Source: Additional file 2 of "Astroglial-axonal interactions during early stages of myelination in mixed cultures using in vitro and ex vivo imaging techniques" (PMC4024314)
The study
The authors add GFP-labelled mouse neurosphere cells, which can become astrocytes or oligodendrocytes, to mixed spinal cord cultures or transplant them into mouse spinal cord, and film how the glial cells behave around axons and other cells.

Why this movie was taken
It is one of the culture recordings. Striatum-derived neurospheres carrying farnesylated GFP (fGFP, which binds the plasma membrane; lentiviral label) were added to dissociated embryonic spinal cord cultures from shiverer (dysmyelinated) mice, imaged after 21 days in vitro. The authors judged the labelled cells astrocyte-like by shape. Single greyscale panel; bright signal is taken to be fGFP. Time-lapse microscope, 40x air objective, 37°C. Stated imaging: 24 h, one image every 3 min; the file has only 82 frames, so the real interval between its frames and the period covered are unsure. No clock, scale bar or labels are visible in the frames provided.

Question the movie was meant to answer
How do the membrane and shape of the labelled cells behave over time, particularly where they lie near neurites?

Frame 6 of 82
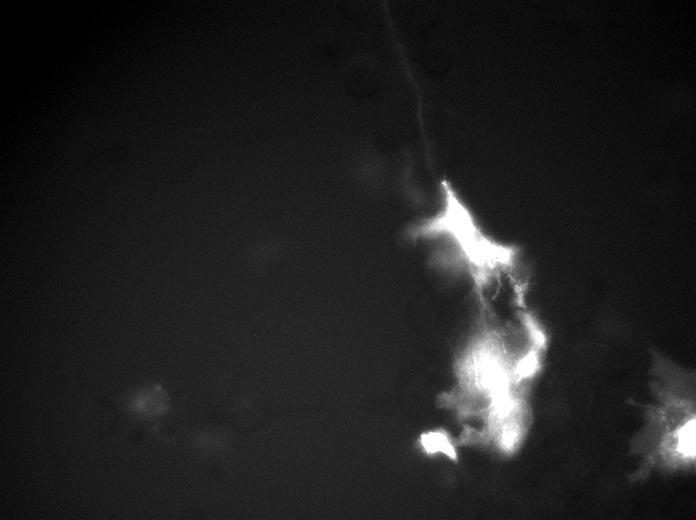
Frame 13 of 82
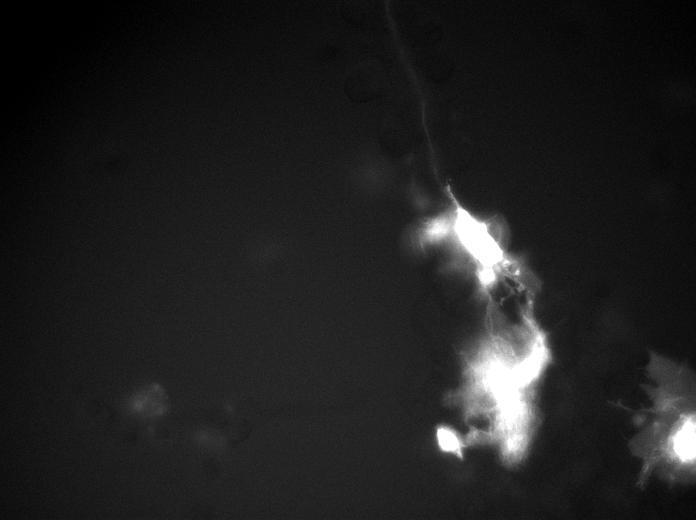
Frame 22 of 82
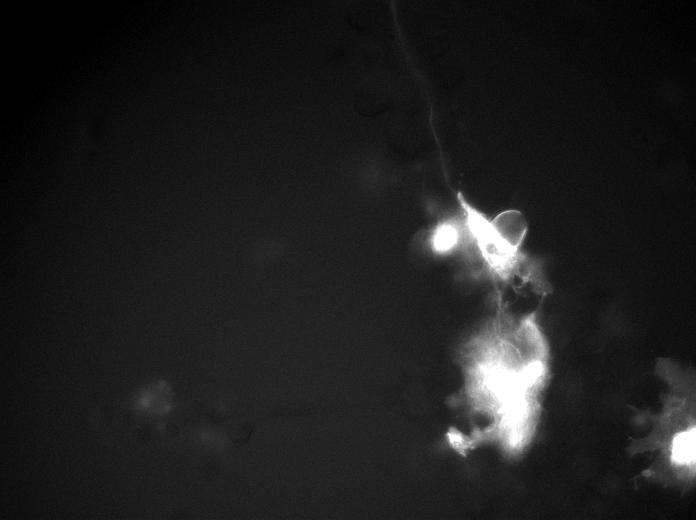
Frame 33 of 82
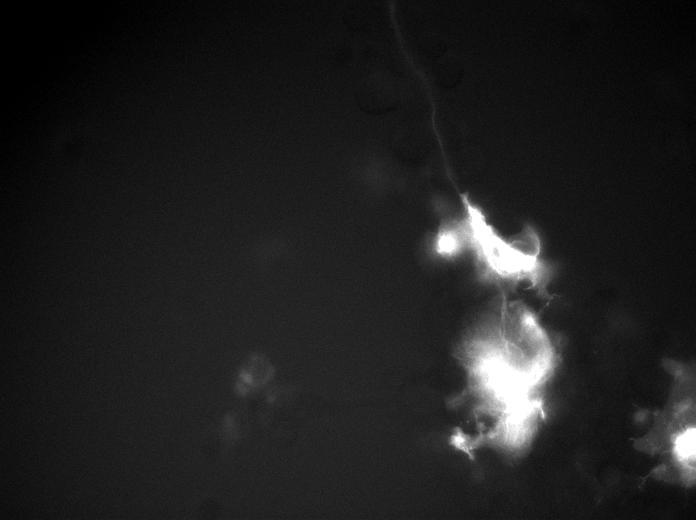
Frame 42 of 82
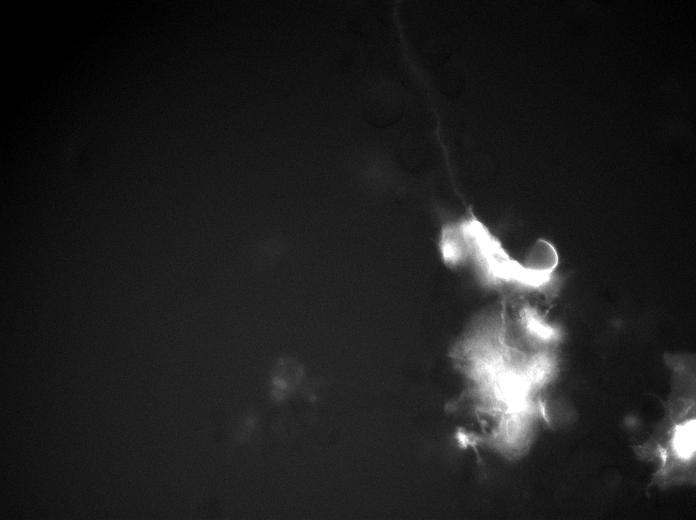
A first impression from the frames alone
Dome flattening, a body's jump and loss of a fine tether fall at about the same time. Seen: between frames 22 and 24 the dome becomes a sheet with a tip drawn away from the outlying bodies, and the main outlying body is displaced in roughly the same direction, toward the cluster. The tether visible at 21 and faintly at 22 appears to end freely at 24-26. Inference: a load-bearing link may have failed and released tension across the network. A puff of flow or a stage disturbance is the main alternative, although nearby fine structures and the flat cell do not jump comparably.

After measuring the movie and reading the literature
Stuck cell clump slips; the tether survives
In one recording, one small clump of cells suddenly slid about 43 pixels along a faint fibre towards the main group, as if its far-side grip had let go, while the fine strand thought to have snapped was still attached afterwards; why it slid was not tested.

The first reader linked three events at frames 21-26: a dome flattening, an outlying body jumping and a fine strand letting go, and proposed a failed load-bearing link. I counted one such event, in one clump, in one movie; a search of the other three found none, and two of those are other preparations.

Two of the three events are real and fall in the same interval. Between frames 22 and 23 the body moves (+41,-12) pixels, the largest of 81 steps, and the dome makes its second-largest change of 81. The third does not hold: the strand is continuous at frame 23, after the jump. It dims from 24 and is lost around 31-34, so it may have weakened afterwards, but its breaking did not start the jump.

The stage and a gap in recording are poor explanations: nine fixed objects move a median 0.3 pixels and change elsewhere is ordinary. The movement is graded, 45 pixels on the clump's left, 41 for the body, 18 for a small spot on its right and 11 for a ring-shaped shadow towards the cluster. One frame earlier the same objects move 2.4 to 7 pixels, above a drift of 0.2. Shadows left of the body vanish. Afterwards a quick decay plus steady travel fits best. I read this as a left-hand grip yielding, then pulling or crawling to the right. That part is untested: grip and fibre are unlabelled and no force was measured.

Several results speak against me. The dome's rank at the jump has a chance of about 0.025, though picked after looking, and its 7th-largest change follows at once, so a gentle flow touching both is possible. Two near-fixed objects shift 2.3 and 2.6 pixels at the jump. The clump later travels steadily and turns back, which needs active movement. In Additional file 1 a small body crosses the field at a similar speed per frame with no slip from rest. I have lowered the probability of grip loss to 55%. Outside the event, dome and clump do not vary together significantly (rho 0.15, p=0.17).

The paper reports the dome as blebs changing shape; its Figure 4 stills appear to bracket the flattening, and its bright-field panel shows a fibre with cells running left. It does not mention the slip. Tense axon networks that move when attachments yield are known (PMC5478281); what is left as new is this single, unreported example.

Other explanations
1) Fine-tether failure released network tension (first reader). Against: strand attached at 23, after the jump; cluster edges 0.1 px and cell middle 0.3 px at 22>23. For: strand dims from 24. About 4%. 2) Gentle flow or knock moving both clump and dome. For: same interval, both rightward, dome rank 2 of 81, lower body and bodies by the neurite +2.6 and +2.3 px. Against: precursor, graded displacement, lower dot 0, cluster 0.1, travel continues 25 frames. About 20%. 3) Burst of active cell movement without stored tension. For: later travel and reversal, fast-moving body in S1. Against: one-interval slip after long rest, grading. About 17%. 4) Missing frames or splice: change elsewhere 1.13x usual; Figure 4 clock fits 3 min spacing by eye. About 3%. 5) Stage shift or refocus: Methods state focus-hold and software stage-shift compensation; fixed objects median +0.3 px. About 1%.

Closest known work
Nearest: PMC5478281 (opened, passages): cultured axon networks under tension; pull sometimes collapsed the whole network onto the explant, 'due presumably to a disturbance of the attachments of the axons to the substrate'. Same: stretched fibres move when attachments yield. Left as new: one spontaneous clump in a spinal glia-neuron culture, with a measured precursor, graded slip and two-phase travel. PMC4024314 (source, opened): dome shape change; no clump. PMC3267745 (opened, passages): same group and culture type, farnesylated-GFP membrane 'bubbles' moving along neurites; covers the dome, no clump slip in the passages read. PMC4532915 (axon tension) and PMC6391022 (bleb inflation): search results only, not opened.

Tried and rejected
Whole-field shift and focus change (fixed objects still). Missing time (tile ranks normal). Tether loss (strand still there at 23). Dome-body coupling outside the event: Spearman 0.15, p=0.17; of 9 body steps over 8 px, dome ranks are 2, 7, 11, 18, 26, 40, 52, 53, 77, so coupling is not general, though the top two both fall at the event. Pure decay and pure straight line for the travel (worse AIC; points are not independent). Repeat elsewhere (0 of 3). Inconclusive: dark-fibre displacement (scores about 0.7) and the ring shadow's early travel (0.5-0.6) by template. No micrometre lengths claimed: pixel size is not given.

